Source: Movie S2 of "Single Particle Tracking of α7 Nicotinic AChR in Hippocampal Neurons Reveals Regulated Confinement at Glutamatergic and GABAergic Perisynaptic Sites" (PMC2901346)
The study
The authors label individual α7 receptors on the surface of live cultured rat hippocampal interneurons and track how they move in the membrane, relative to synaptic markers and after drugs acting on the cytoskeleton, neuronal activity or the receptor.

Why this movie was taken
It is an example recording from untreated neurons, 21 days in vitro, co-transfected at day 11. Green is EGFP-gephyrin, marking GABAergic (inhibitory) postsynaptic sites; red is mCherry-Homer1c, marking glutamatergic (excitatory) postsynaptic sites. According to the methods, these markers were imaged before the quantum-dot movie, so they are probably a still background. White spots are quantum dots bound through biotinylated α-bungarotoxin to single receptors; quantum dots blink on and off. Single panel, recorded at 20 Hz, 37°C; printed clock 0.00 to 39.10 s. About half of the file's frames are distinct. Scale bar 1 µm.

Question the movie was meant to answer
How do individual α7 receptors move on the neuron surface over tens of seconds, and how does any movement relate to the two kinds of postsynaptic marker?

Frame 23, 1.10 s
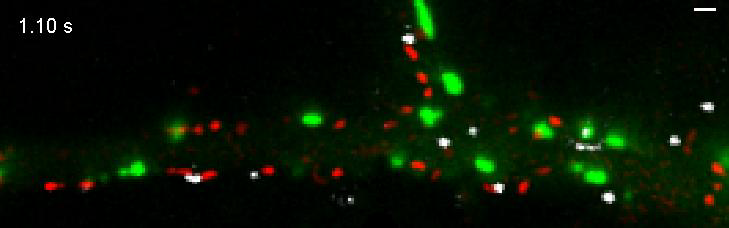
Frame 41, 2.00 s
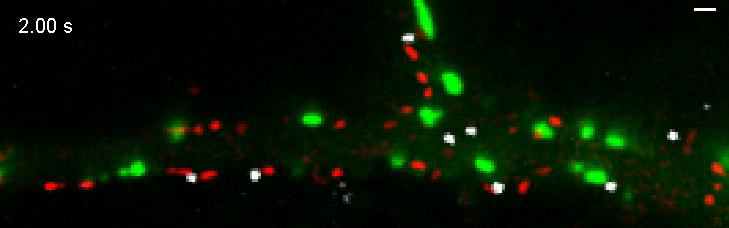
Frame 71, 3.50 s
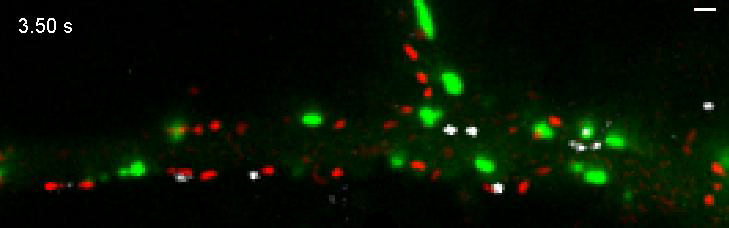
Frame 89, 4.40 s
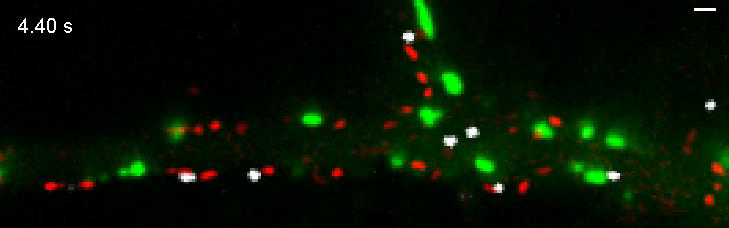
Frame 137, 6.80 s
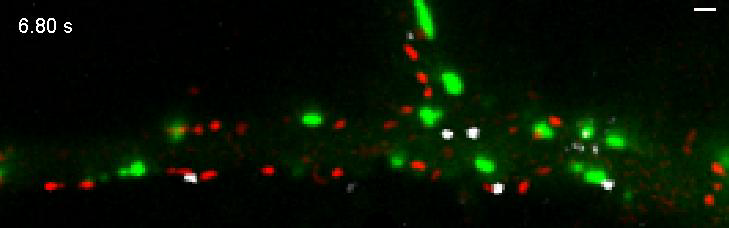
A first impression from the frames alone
Α7 receptors stop at the rim or flank of both kinds of synaptic marker and are not seen settling on the cluster centres. Seen: the branch receptor sits at the end of a Homer1c cluster, the shaft-edge and lower-margin receptors along the outer flank, and another about 0.4 to 0.5 µm to one side of the faint Homer1c patch. The free receptor touches the edge of strong gephyrin (about 2 to 7 s and 12.6 to 15 s) and of upper gephyrin (33.5 to 34.6 s), overlapping only the rim. The offset direction differs between sites, so one shift between channels would not explain all of it. Inference: α7 may be held loosely in perisynaptic membrane, outside the scaffold core, at both excitatory and inhibitory sites. The notes treat contacts as proximity and do not point out the shared rim position. Limits: still markers, an edge-on membrane at the shaft margins, and few receptors.

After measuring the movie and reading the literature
Nicotinic receptors beside synapse markers, one inside
In this one movie 4 of 10 tracked receptors spend a third or more of their time just beside an excitatory synapse marker and one sits on such a marker, so it illustrates the paper's own result but cannot by itself show that receptors avoid the marker centres.

The first reader saw α7 receptors resting at the rims of both kinds of synaptic marker and never on the centres. I located every quantum dot and measured its distance to outlines of the still markers. Registration, membrane shape and other marked cells could not be tested, and the avoidance test that could be run for Homer1c came out against avoidance.

Part of the observation holds. Of the four receptors named at Homer1c, three lie beside it: on the branch, along the shaft edge and near the faint patch, 0.13 to 0.33 µm outside the outline. Counting every tracked receptor, 4 of 10 have at least a third of their positions within 0.3 µm outside Homer1c. The average is 25.6%, against 12.4% for tracks placed at random (p = 0.05). This weakens to p = 0.156 with a tighter outline.

The fourth named receptor is not at a rim. It is inside the outline in 97% of detections, 0.13 µm from the centroid. When it blinks off, the bright part of the cluster appears beneath it. Because of it, positions inside Homer1c exceed chance (12.0% against 2.8%); without it they equal chance.

The gephyrin contacts are mostly near passes by one free receptor. It reaches the outline in 1 of 3 named episodes, with median distances of 0.32 to 0.39 µm. It moves somewhat more slowly nearby, but not significantly (p = 0.35 and 0.19), and its time close to gephyrin is within the range of simulated free diffusion. Few positions lie inside gephyrin (0.2% against 5.5%, p = 0.068), but few lie around it either. A dim source over another gephyrin cluster behaves like one defocused spot and is not counted.

The shaft-edge case is fragile: a 0.14 µm shift puts that receptor inside Homer1c for 59% of detections. The branch and faint-patch cases survive that shift.

The likeliest explanation is that slow receptors in this cell tend to stay near excitatory sites and sometimes lie on them, while the gephyrin encounters are passing. Positions are seen; what holds a receptor is untested.

This is the source paper's headline (PMC2901346). It states confinement beside both synapse types and avoidance of postsynaptic densities, plots trajectories and distances in Figs 3 and 4, and cites this movie while giving 2% of positions over gephyrin and 4% over Homer1c. A review repeats it. What remains is a correction to one example.

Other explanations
1. Chance geometry: a ring around a small marker is larger than its interior (about 5-fold for Homer1c, over 2-fold for gephyrin). For: the free receptor's share inside gephyrin and in the 0-0.3 µm ring (1.7 and 5.7% linked; 2 and 9% cleaned) falls within the 5-95% simulated range. Against: four tracks staying near Homer1c. About 75% likely for the free receptor at gephyrin, 20% for the whole pattern.

2. Channel offset or a membrane seen edge-on. For: a 0.14 µm shift raises the shaft-edge receptor from 8 to 59% inside, with the lower-margin one still 91% inside; I found no registration statement in the passages read. Against: branch and faint-patch receptors stay outside under that shift. About 50% likely for the shaft-edge case, 10% for all.

3. The quantum dot is too large to enter the synaptic cleft. The paper argues this is unlikely to explain the small synaptic fraction. Untested here; one dot over a Homer1c core neither proves nor excludes it. About 15% as a contributor.

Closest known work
PMC2901346 (source, opened): same claim and same movie, with population data. Left as new: only that one example in the movie sits on a Homer1c core, which the paper's 4% already allows.

PMC4220116 (review, opened): repeats the α7 perisynaptic result near both synapse types and describes earlier work on a perisynaptic annulus on spines.

PMC9842668 (abstract only, not opened): mGluR5 in perisynaptic nanodomains, prevented from entering the synapse; different receptor.

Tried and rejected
A check let the free-receptor box overlap the faint-patch box and the dim source; a check separates them and its values replace those for the chance test. The linked free track may include some faint-patch positions; the cleaned track gives the same episode distances within 0.04 µm. Scan of channel shifts: the highest inside share (0.27) lay at the scan limit, so no correction was found. Slowing near clusters: no consistent trend in the step table, whose nearest bins hold few steps, and not significant in either gephyrin test. Brightness profile of the dim source: peaks are not broader than a sharp dot, so the defocus reading rests on its several peaks per frame and shared flicker. The first marker image was partly hidden by bright dots, so the lower-margin case was rechecked in dark frames.

